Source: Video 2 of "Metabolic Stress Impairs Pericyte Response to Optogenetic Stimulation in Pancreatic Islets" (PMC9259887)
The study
The authors image blood flow in the exposed pancreas of living, anaesthetised mice. They use light to stimulate pericytes (cells lining capillaries) and compare normal and high-fat diets.

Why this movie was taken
It is the example of laser stimulation directed at an islet in a normal diet-fed mouse. The caption gives no genotype; from the text it should be NG2-Cre x ROSA26-ChR2-tdTomato, in which NG2-positive cells, including those in exocrine tissue, carry the blue-light-gated channel ChR2. Grey is rhodamine-dextran (150 kDa) injected into the blood; red blood cells appear as dark shadows in the labelled vessels. Blue light (473 nm, 150 ms pulses, 1 Hz, 10 flashes) comes from a 200 µm fibre; rhodamine lets the lit field be seen. Methods: 3.8 s baseline, then flashes, then 7 s more. Single panel, single z-plane, widefield, 308 × 564 µm, 150 frames/s, 23 s in total by the caption; the file repeats many frames, so its frame timing is unsure. No clock.

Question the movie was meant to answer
Does blood flow in and around the islet differ before, during and after light stimulation, and if so where and when?

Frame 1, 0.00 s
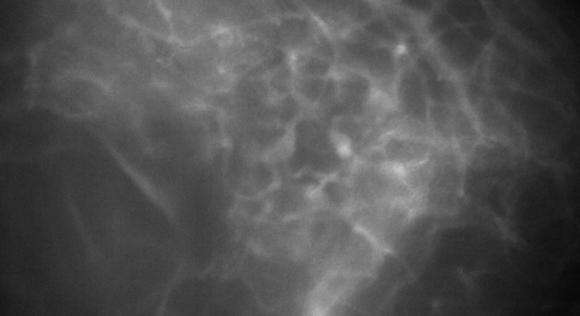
The islet is perfused and probably still at its unstimulated baseline, as no blue-light flash is evident. Plasma carrying the 150 kDa dextran, which mostly stays inside vessels, fills a tortuous capillary network that wraps around dark, unlabelled clumps, probably endocrine cells. This dense mesh fits an islet core. The longer, straighter vessels around it probably serve exocrine tissue, and the broad bright vessel leaving the islet's edge could be a collecting venule or a feeder; only flow direction would tell.

Islet capillaries bring glucose to the endocrine cells and carry their hormones away. Pericytes wrap these capillaries and help set their diameter. They cannot be picked out here, although their tdTomato could add to the rhodamine signal. Opening ChR2 should depolarise NG2-positive cells, let calcium in and drive actomyosin contraction. Because resistance rises steeply as a vessel narrows, even a small squeeze could slow red cells. The 200 µm fibre may also reach exocrine pericytes and, if they express ChR2, arteriolar smooth muscle cells, so slowing within the islet need not begin there.

The capillary lumens are open to plasma, with no obvious focal closure, though out-of-focus haze limits how well calibre can be judged. One frame cannot show flow; that needs the red-cell shadows to be followed over time.

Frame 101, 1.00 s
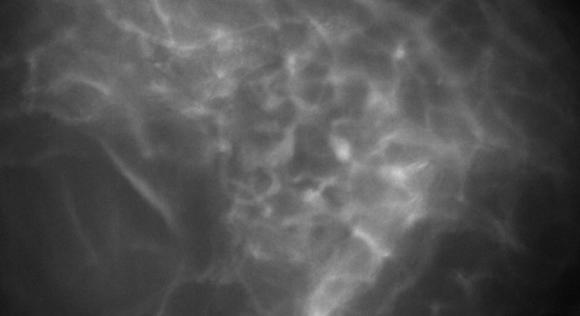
The islet and the exocrine tissue around it are actively perfused at their unstimulated baseline. Red-cell shadows stream along the long exocrine vessel that skirts the islet's border, running away from the islet at roughly 180-220 µm/s or more, so this vessel probably drains. In a slower side branch farther out they move at about 60 µm/s and join a larger exocrine trunk, as blood does in a collecting venule. Inside the islet, plasma brightness flickers from moment to moment in many capillaries, above the flicker of the tissue between them. Red cells are therefore passing there too, but too fast to follow one by one.

No flash lights the field, and no capillary closes or empties of plasma. The whole pancreas shifts about 5 µm and returns within 0.7 s, most likely with breathing, and capillaries on the two sides of the islet sharpen and soften with it. The sharper capillaries are therefore not evidence of dilation, nor the fading ones of constriction.

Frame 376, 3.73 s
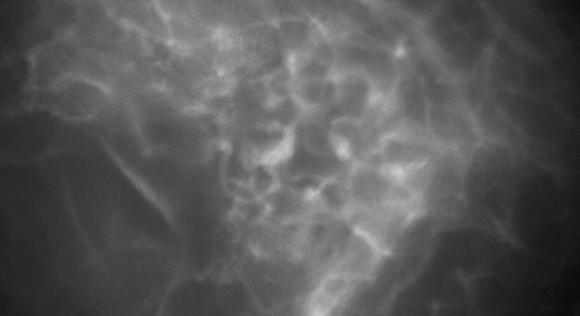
The islet keeps its baseline blood flow until 3.73 s, when its first blue-light pulse probably begins. Red cells still leave along the border exocrine vessel at about 200 µm/s and move through the outer side branch at about 60-100 µm/s, while flicker from passing cells in the islet's capillaries stays level. One small exocrine capillary on the islet's far side already slows, from about 70 to 25 µm/s between 2 and 3.7 s, so not every flow change here needs light.

At 3.73 s several islet capillaries brighten together, most strongly a wide segment beside a dark endocrine clump and the small loops next to it, while distant exocrine vessels barely change. This fits blue light exciting rhodamine in the lit patch. A passing plasma gap could brighten the wide segment, but less easily its neighbours and the tissue between them at once, so the brightening is not dilation. ChR2 opens within milliseconds, but contraction takes longer to build, so an immediate squeeze is not expected. The tissue rocks about 1.4 times per second, probably with breathing.

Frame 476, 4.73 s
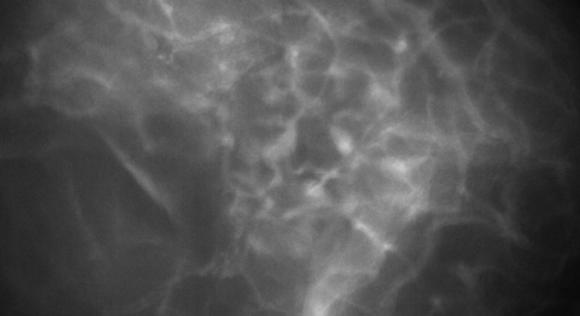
The islet has now received a clear blue-light pulse, and blood flow has not yet fallen. Plasma rhodamine flares to saturation in the wide segment, the small loops beside it and neighbouring capillaries from about 3.78 to 3.94 s, and the flare is gone by 4.06 s. The saturated patch is roughly 100-135 µm across and lies within the islet, while distant exocrine vessels barely brighten. Islet pericytes therefore receive the strongest light, though weaker scattered light could still open ChR2 further out.

After the pulse, red cells still run at about 200 µm/s in the border exocrine vessel and about 80 µm/s in the outer side branch. Flicker from red cells crossing the wide segment, its loops and the capillary along the base of the clump is at least as strong as before, and the branching pattern is unchanged. One pulse has probably begun calcium entry in ChR2-bearing pericytes, but any contraction has not yet raised resistance enough to slow the blood. The sharper exocrine vessels at 4.73 s fit tissue motion.

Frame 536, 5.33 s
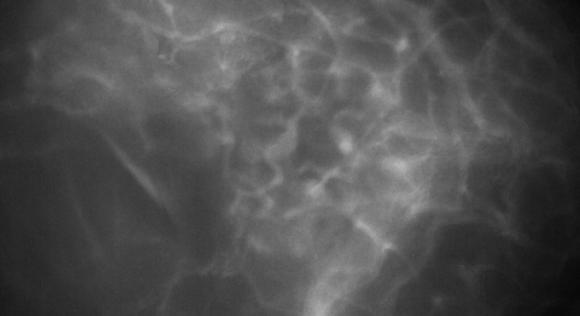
The blood begins to slow as the islet takes its second blue-light pulse, at about 4.78-4.94 s. In the long exocrine vessel along the islet's border, red cells that ran at about 200 µm/s drop to about 120 µm/s by 5.0-5.2 s and keep decelerating, and cells in the outer side branch fall below their baseline pace. The first measurable slowing thus comes a little over a second after the first pulse, time enough for ChR2-driven calcium entry to start contraction in mural cells. It appears in a vessel draining away from the islet, so the site of added resistance need not be there; it could lie in islet capillaries or in a lit arteriole upstream.

Inside the islet, shadows still cross the wide segment and the capillary along the clump's base too fast to track. Rhodamine again saturates in the same patch, and a faint glow crosses the islet's edge, so nearby exocrine pericytes may be lit directly. Between pulses no capillary closes, and the crisper loops at 5.33 s fit tissue motion.

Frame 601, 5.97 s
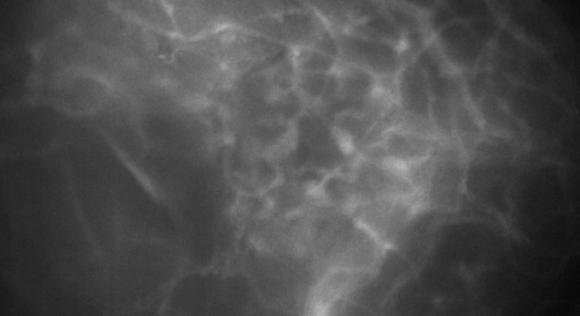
Red cells come almost to rest in the exocrine vessel along the islet's border, while the islet still carries flow. Shadows in that vessel creep at about 50 µm/s around 5.4 s and about 20-40 µm/s by 5.7 s, and those in the outer side branch fall to about 20-30 µm/s, a third of baseline or less. In the islet, shadows still flicker through the wide segment, its loops and the capillary along the clump's base, moving roughly 200 µm/s or more. Drainage around the islet is therefore failing before flow inside the lit capillaries does, which points to a raised resistance upstream of those exocrine vessels or to a pressure change across the network.

The third pulse, at about 5.77-5.93 s, holds the 1 Hz drive on ChR2-bearing pericytes and saturates plasma rhodamine on both sides of the dark endocrine clump. The islet has also begun to dim by about 4% and shift sideways by 2 µm, which could reflect lost blood volume or simple drift. The quick softening near 5.55 s is breathing-like, and no capillary visibly closes.

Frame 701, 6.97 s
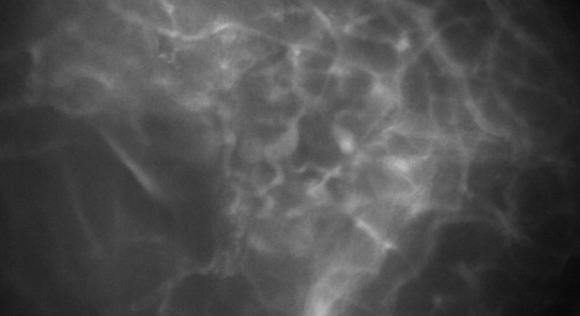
Flow has stopped in the exocrine vessels beside the islet, and it is now starting to fail inside the islet. In the border vessel the red cells stand still from about 6.0 s and drift slightly backward by 6.7 s. Those in the outer side branch and trunk halt as well. Backward drift means that the pressure pushing blood along these vessels has fallen almost to nothing, not merely that their lumens have narrowed.

In the islet, shadows still cross the wide segment and the capillary along the clump's base through 6.3 s. By 6.4-6.7 s those in the wide segment move at only about 70 µm/s, slow enough to be seen as separate cells. This is about 2.5 s after the first pulse, a delay consistent with mural-cell contraction building over repeated calcium entry.

The fourth pulse, at about 6.77-6.93 s, saturates the same capillaries, so they still hold plasma. The wide segment's sharp outline just afterwards resembles 6.30 s and fits focus better than local narrowing.

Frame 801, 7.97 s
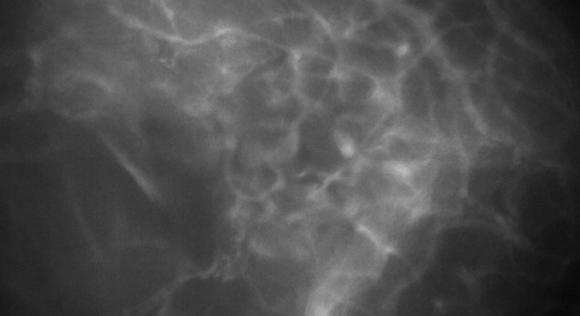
Blood flow inside the islet collapses about three seconds after the first pulse. At 7.0 s only a few red cells can be seen, as separate dark dots. Those in the capillary along the clump's base fall from about 170 µm/s to 60 µm/s by 7.3 s and are almost still by 7.5 s, while those climbing the loop toward the wide segment slow from about 120 to 50-70 µm/s. From 7.3 s the flicker of passing cells in the lit capillaries is down to roughly a tenth of baseline. Motion in the border exocrine vessel returns briefly at about 50 µm/s, then ends by 7.4 s, whereas the outer exocrine trunk and its branch flow again at about 50 and 25 µm/s. The arrest is therefore centred on the islet and its border rather than on the whole field.

The wide segment pales from about 7.14 s and loses its sharp outline, but the fifth pulse, from about 7.77 s, makes it flare throughout, so it is stagnant rather than empty. Mural-cell contraction in the lit tissue or its feeding arteriole is the likely cause; the capillary outlines do not show where. Focus contributes to the paling.

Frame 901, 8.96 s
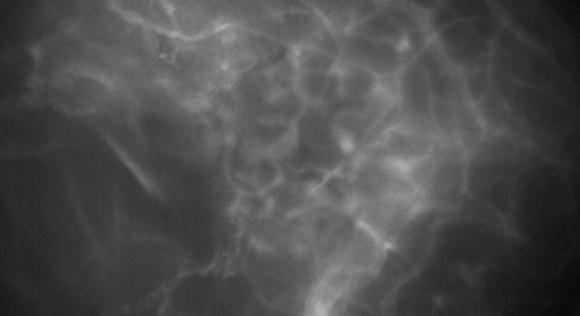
The islet's capillaries are now close to standstill. Through 8.7 s almost no red cell visibly advances along the wide segment, its loops or the capillary at the base of the clump, and flicker there stays at about a tenth of baseline although the vessels remain plasma-filled. The exocrine vessel along the islet's border is also still. Farther out, red cells keep moving through the exocrine trunk at about 65-75 µm/s and its side branch at about 40-45 µm/s. Blood can still cross exocrine tissue when it cannot cross the islet, so the fall is not simply a loss of pressure to the whole pancreas.

The wide segment stays a pale, curved band, outlasting the brief softening at 8.29 s. The islet as a whole is about 7% dimmer than at baseline and displaced about 3 µm, so less fluorescent plasma, a slow shift in depth, or both could explain this. The sixth pulse, at about 8.76-8.92 s, flares in the segment and renews the drive on ChR2-bearing pericytes. No point of closure is visible.

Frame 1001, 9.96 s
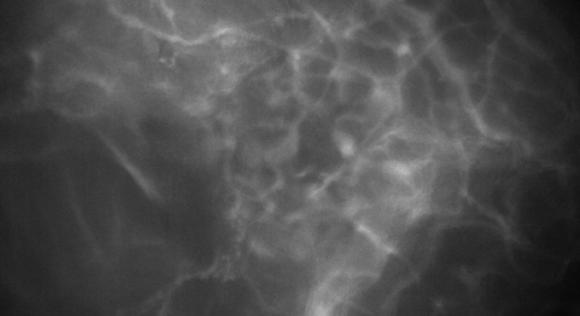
A trickle is all that remains of the islet's flow. Two red cells, close together, enter the capillary along the base of the dark endocrine clump and creep along it at about 50 µm/s, slowing to about 25 µm/s by 9.7 s. A single cell in the flank capillary beside the loops creeps at a similar pace. Before stimulation cells passed here too fast to follow, so islet flow is now at most about an eighth of a 200 µm/s baseline. That cells can pass at all shows this route has not been pinched shut, and resistance may be added elsewhere, perhaps upstream.

The exocrine vessel along the islet's border remains still, while the outer trunk and its branch still carry cells at about 60-70 and 40 µm/s. The seventh pulse, at about 9.76-9.92 s, saturates plasma in the wide segment, its curved arm and the capillaries toward the islet's edge, so they remain full but nearly stagnant. The segment stays pale while the tissue twice passes through the breathing-like focal shift, so that rapid motion does not explain it; slow drift or reduced plasma could.

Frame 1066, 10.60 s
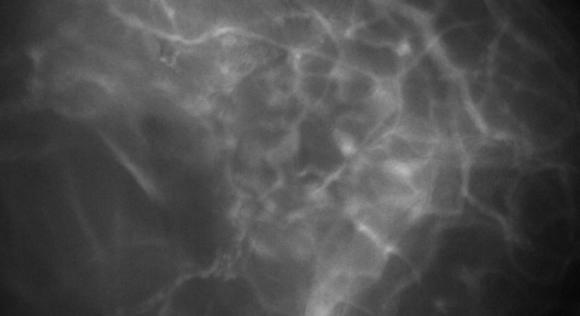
The islet stays nearly stagnant between its seventh and eighth pulses. The pair of red cells in the capillary along the clump's base pauses at about 10.0-10.3 s, then creeps on at 25-35 µm/s, and another cell edges slowly along the loop toward the wide segment. Such stop-and-go movement suggests that the pressure difference across these capillaries is now so small that slight changes in it decide whether a cell moves. The border exocrine vessel remains still. The outer trunk runs on at about 70 µm/s while its side branch eases from about 40 to 30 µm/s.

Capillaries soften together around 10.18-10.28 s and sharpen again by 10.49-10.60 s, in step with the exocrine vessels, which fits breathing. The capillary that descends past the bright vessel spot becomes clearer with a dark streak along its side. Because that streak does not travel, it could be a gap between two capillaries or stalled cells. The wide segment remains pale, and no capillary empties.

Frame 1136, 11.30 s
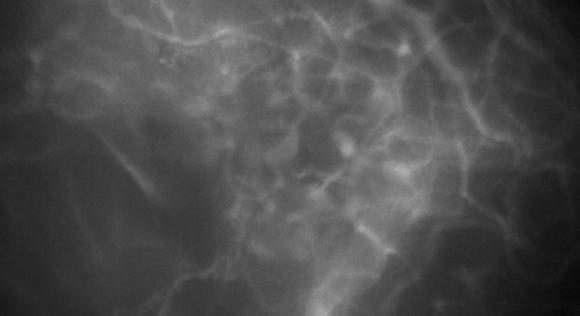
The islet's near-standstill persists through its eighth blue-light pulse, at about 10.75-10.91 s. Red cells in the capillary along the clump's base creep at about 25 µm/s, and one in the loop moves toward the wide segment at a similar pace, while the border exocrine vessel stays still. The stagnation now reaches outward: cells in the outer side branch drop to about 10-20 µm/s, though the trunk it joins still runs at about 60 µm/s. Continued drive of ChR2-bearing mural cells, including any in exocrine tissue, could spread the effect. So could falling inflow to that branch.

The flare fills the wide segment, its curved arm and the loops, so these capillaries still hold plasma even though little flows through them. Slight extra brightness at 10.95 s matches the tail of the light pulse rather than dilation. The dark streak beside the descending capillary becomes indistinct by 11.30 s together with neighbouring vessels, which favours a focus-dependent gap between vessels over stalled red cells.

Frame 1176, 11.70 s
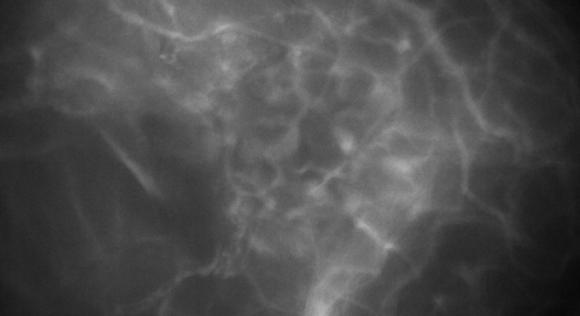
The islet stays almost without flow after its eighth pulse. The same few red cells creep at about 25 µm/s along the capillary at the clump's base and in the loop, with long stretches of unmoving plasma between them, and the border exocrine vessel remains still. The outer side branch comes close to a halt by 11.7 s, while the trunk still carries cells at about 60 µm/s, so blood continues to pass by routes that avoid the islet.

The small loops become distinct at 11.50 s, soften at 11.57-11.63 s and return as nearly closed rings by 11.70 s. Reopening and closing that fast is implausible for pericytes, and it accompanies the breathing-like shift of the whole tissue. Capillaries on the loops' side of the islet sharpen while exocrine vessels across the islet soften, which suggests a slight tilt rather than redirected blood. The descending capillary also reappears, so its earlier fading was not lasting plasma loss.

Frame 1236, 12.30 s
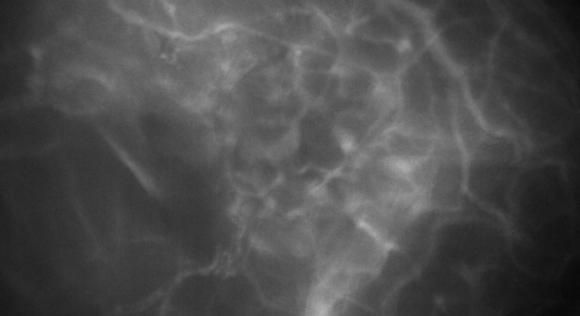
The islet takes its ninth blue-light pulse at about 11.75-11.91 s with its blood still nearly stationary. One red cell creeps from the loop toward the wide segment at about 25 µm/s, and the earlier pair continues along the capillary at the clump's base at the same pace. The border exocrine vessel and the outer side branch show no clear advance, leaving the exocrine trunk, at about 70-80 µm/s, as the clearest remaining stream. Contraction sustained by eight seconds of repeated calcium entry would fit this, although no capillary is seen to close.

Rhodamine saturates in the wide segment, its curved arm and the loops, and the descending capillary brightens along its length without an obvious break. Plasma therefore still fills the whole path, which shows that filling and flow have come apart. By 12.20-12.30 s the descending capillary and small loops soften while exocrine vessels across the islet sharpen, reversing the pattern at 11.70 s, as a tissue tilt would.

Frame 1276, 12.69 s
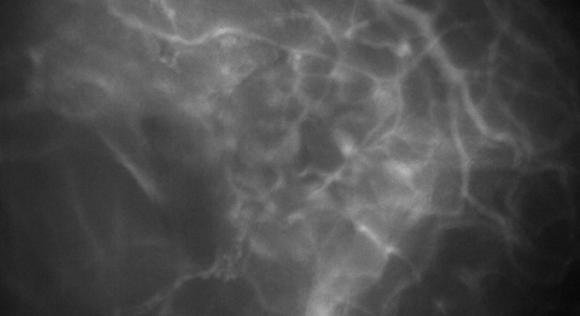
The islet remains nearly stagnant after its ninth pulse: red cells in the capillary along the clump's base still creep at about 25 µm/s, and the border exocrine vessel is still. The outer trunk flows on at about 70-85 µm/s. Endocrine cells beside such capillaries would receive little fresh blood and could release hormone into plasma that is hardly carried away, if the slowing lasted.

Between the bright vessel spot and the branch point above it, a hazy capillary path resolves from about 12.43 s into two slender limbs with a dark gap between them, clearest at 12.63-12.69 s. Exocrine vessels sharpen over the same period while the small loops soften, so a change in depth explains the thinner-looking limbs better than constriction. The gap could separate two neighbouring capillaries, or be red cells stalled along the centre of one vessel. From the branch point, a capillary also reaches toward the long exocrine vessel. Such a link could carry blood between islet and exocrine tissue, but the two may only cross at different depths.

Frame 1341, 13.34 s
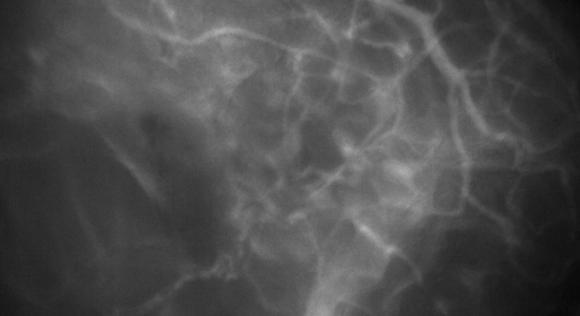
The islet takes its tenth blue-light pulse at about 12.78-12.90 s, probably the last of the train, with its blood close to a standstill. A cell nearing the far end of the clump-base capillary moves at about 20-25 µm/s, little else in the islet moves, and the border exocrine vessel and outer side branch are still. The exocrine trunk, which kept flowing through the pulses, now slows too, to about 60 µm/s. A nearby exocrine vessel running toward the islet still carries cells at about 75-95 µm/s, so the arrest is not universal.

ChR2 should close soon after this pulse, but calcium removal and relaxation of mural cells usually take longer, so flow need not return at once. The flare shows plasma throughout the wide segment, its curved arm and the loops. Afterwards the curved arm fades while a thin capillary limb resolves above the segment, as a shift in focal depth would produce; the islet is now at its dimmest, about 10% below baseline around 13.2 s. Local narrowing could add to the slimmer profile but cannot be separated from focus.

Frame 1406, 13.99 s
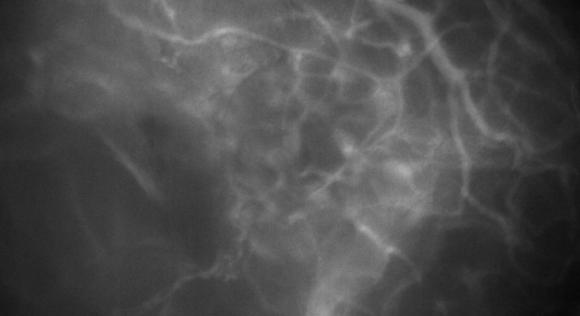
The light has probably ended, but blood flow has not recovered. An eleventh pulse would fall near 13.8 s, yet rhodamine does not flare at 13.77 or 13.88 s. In the islet a red cell in the clump-base capillary still moves only about 20 µm/s, and the wide segment, loops and border exocrine vessel are still. The exocrine trunk fades to no more than about 30 µm/s, its lowest so far. ChR2 should have closed a second ago, so the persisting arrest fits mural cells that are still contracted while they clear calcium. One exocrine vessel running toward the islet carries cells at about 75-95 µm/s, so pressure remains available nearby.

The wide segment stays a pale band along the clump. The two limbs between the bright vessel spot and the branch point keep the same dark gap throughout; with flow arrested, a fixed gap can be either two neighbouring capillaries or stalled cells. By 13.99 s some links fade while other vessels sharpen, again fitting a focal shift.

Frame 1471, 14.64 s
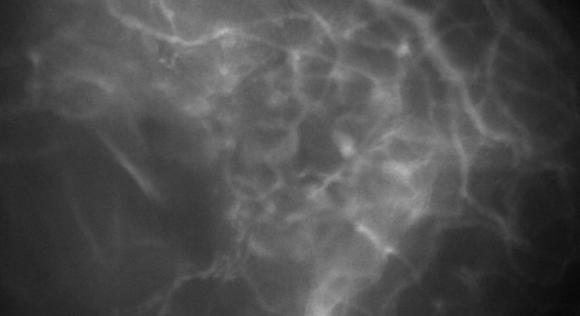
The islet is still without effective flow about 1.7 s after its tenth pulse, and no flare appears through 14.64 s. The last red cell followed along the clump-base capillary comes to rest near 14.2 s, flicker in the lit capillaries stays below a tenth of baseline, and the border exocrine vessel, side branch and trunk show no clear advance. Only the exocrine vessel running toward the islet keeps cells moving, at about 75-95 µm/s. The arrest has therefore outlasted the light, as expected if mural cells relax more slowly than ChR2 closes.

The two limbs between the bright vessel spot and the branch point keep their dark gap until about 14.53 s; by 14.64 s the limb nearer the branch point fades while its neighbour stays distinct, so two capillaries at different depths now seem likelier than stalled cells in one vessel. The long exocrine vessel softens as the small loops sharpen and the wide segment's curved arm becomes clearer. A tilt explains this, because no moving red cells accompany it.

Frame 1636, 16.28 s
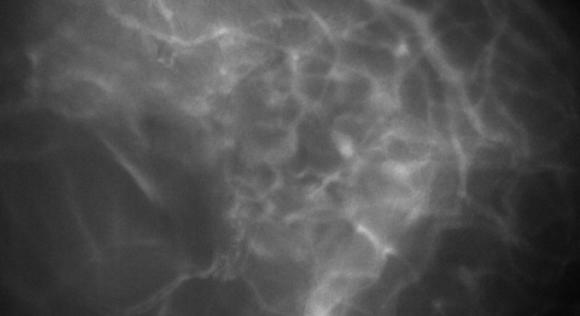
Blood flow starts to return, outside the lit capillaries first. At about 15.1 s, roughly 2.2 s after the tenth pulse, red cells suddenly stream again along the border exocrine vessel, away from the islet and at full pace within a few frames. The outer side branch follows at about 15.8 s and is back near 90 µm/s by 16.28 s. A small capillary on the islet's far side also accelerates, from about 25 to over 100 µm/s.

In the islet the change is stranger: from about 14.7 s the red cells in the clump-base capillary run backward, at about 50 µm/s at first, for some 60 µm. They turn near 15.9 s and go forward again at 50-100 µm/s. Pressure has probably returned at the exocrine end of this capillary before its islet end, so its direction depends on which neighbour reopens first. The wide segment itself still shows no moving cells.

This fits mural cells relaxing over seconds after the light. The capillaries' brief softening and sharpening continue with breathing, and no widening is seen, so the resistance that fell may lie in feeding vessels out of focus.

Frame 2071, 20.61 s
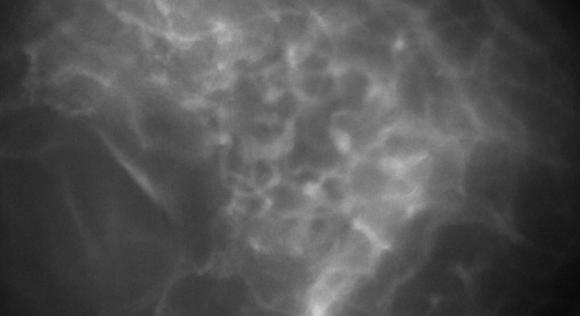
The islet is reperfused. At about 16.4 s plasma rushes into the capillary along the islet's flank, which brightens by about a fifth within 0.1 s. Red cells and bright plasma then pass through the loops at 16.5-17.0 s, when a front also travels the clump-base capillary at about 70 µm/s. From about 17.2 s shadows flicker across the wide segment again, and by 19-20 s islet flicker is back near its baseline level. Recovery in the lit capillaries therefore trails the border exocrine vessel, which runs at about 200 µm/s or more, by over a second, in step with mural cells having relaxed.

The tissue's 4 µm sideways displacement is undone by about 17.5 s, and the islet's brightness climbs back to baseline and slightly above it. Returning blood volume and returning tissue position could both do this, and both follow the return of flow. The clump-base capillary now shows a bright knot beside a dark-centred loop that persists through the breathing cycle. It is probably a branch point or a capillary seen end-on; pooled plasma is less likely now that cells are moving. Exocrine vessels blur and clear with breathing.

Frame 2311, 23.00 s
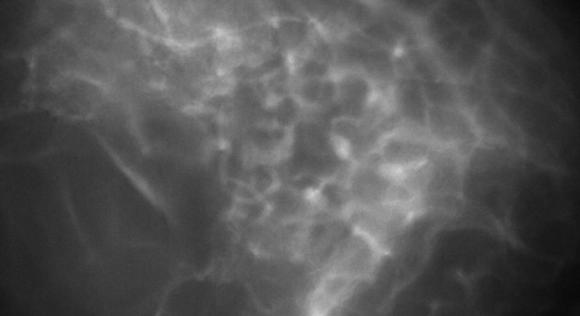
The islet ends the movie with its blood flow restored. Red cells again leave along the border exocrine vessel at about 200 µm/s, the baseline pace, and the outer side branch carries them at about 50-60 µm/s, slightly below its average before light. In the islet, shadows cross the wide segment, its loops and the clump-base capillary too fast to follow, with flicker close to its baseline level. About 10 s after the tenth pulse, ChR2-bearing mural cells have had time to repolarise and clear calcium, and flow through the whole network has followed.

The islet is also back in its original position and about 4% brighter than at the start. The wide segment is nearly as bright as before and about as wide as it was, so its paling did not mark lasting narrowing. Exocrine vessels soften at 22.12 s and clear by 22.25 s with the breathing-like rhythm. The bright knot and dark-centred loop keep their form, as a branch point or an end-on capillary would. The arrest was therefore reversible and left no visible blockage.

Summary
Islet capillaries supply the endocrine cells and carry their hormones away; pericytes can contract to raise resistance. Here ten blue-light pulses, about 1 s apart from 3.8 to 12.9 s, should have depolarised ChR2-bearing NG2-positive cells, and blood flow in and beside the islet then almost stopped and later returned. Before light, red cells left along the border exocrine vessel at about 200 µm/s and crossed islet capillaries too fast to follow. That vessel slowed from about 5.0 s and halted by 6.0 s. Islet flow failed between 6.4 and 7.5 s, leaving single cells creeping at about 25 µm/s, and the flicker of passing cells fell to about a tenth of baseline. The arrest outlasted the light by 2-4 s. Flow returned to the border vessel at 15.1 s and swept through the islet at 16.4-17.2 s.

Capillaries stayed plasma-filled, as each flare shows, and none visibly closed. The islet also dimmed by about 8-10% and shifted 4 µm sideways over the same period, reversing by about 17-18 s. A change in focus accompanies this shift, but cannot explain red cells tracked as they decelerate, stop, run backward and restart.

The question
Yes, flow differs before, during and after stimulation. Slowing begins a little over 1 s after the first pulse in exocrine vessels beside the islet, and reaches the lit islet capillaries about 2.5-3.5 s after it. The effect is uneven: the outer exocrine trunk paused near 6 s, ran at 50-80 µm/s through most of the train and faded near 14 s, while another exocrine vessel kept flowing. Recovery begins about 2.2 s after the last pulse outside the lit capillaries and about 3.5 s after it within them.

The cause is inferred. Contraction of ChR2-bearing pericytes fits, but scattered light could also drive arteriolar smooth muscle, and the movie has no ChR2-negative control. One far-side exocrine capillary was already slowing at 2-3.7 s, before any light. The paper's second normal-diet example also loses red-cell flicker in many islet capillaries during the pulses and regains it afterwards, which makes coincidence less likely.

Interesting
1. The border exocrine vessel stops about 1 s before the islet capillaries and restarts over 1 s before them. A lit feeding arteriole serving both tissues could explain this better than capillary pericytes alone. In cortex, arterioles constrict within about 0.3 s of an optogenetic pulse and microvessels more slowly (PMC9481242), and mouse islets and exocrine tissue have no evident separate arteriolar supply (PMC10378168). Confidence is high for the order, low for the site. Test with light confined to the islet or the arteriole, and ChR2-negative littermates.

2. Red cells in the capillary along the clump's base run backward at 14.7-15.9 s, then forward. Its direction may depend on which neighbouring vessel reopens first, as expected if islet and exocrine capillaries form one network with two-way flow (PMC10378168). Confidence is high for the reversal, moderate for the reason. Test by mapping flow in three dimensions during recovery.

3. The border vessel measures about 8.5 µm before light, 7.3 µm during the arrest and 8.5 µm late, while the wide segment stays near 11 µm throughout the arrest. The border vessel may have narrowed or emptied slightly, but it was also in sharper focus, which alone could make it look thinner. Confidence in real narrowing is low. Test with z-stacks and pericyte calcium imaging.

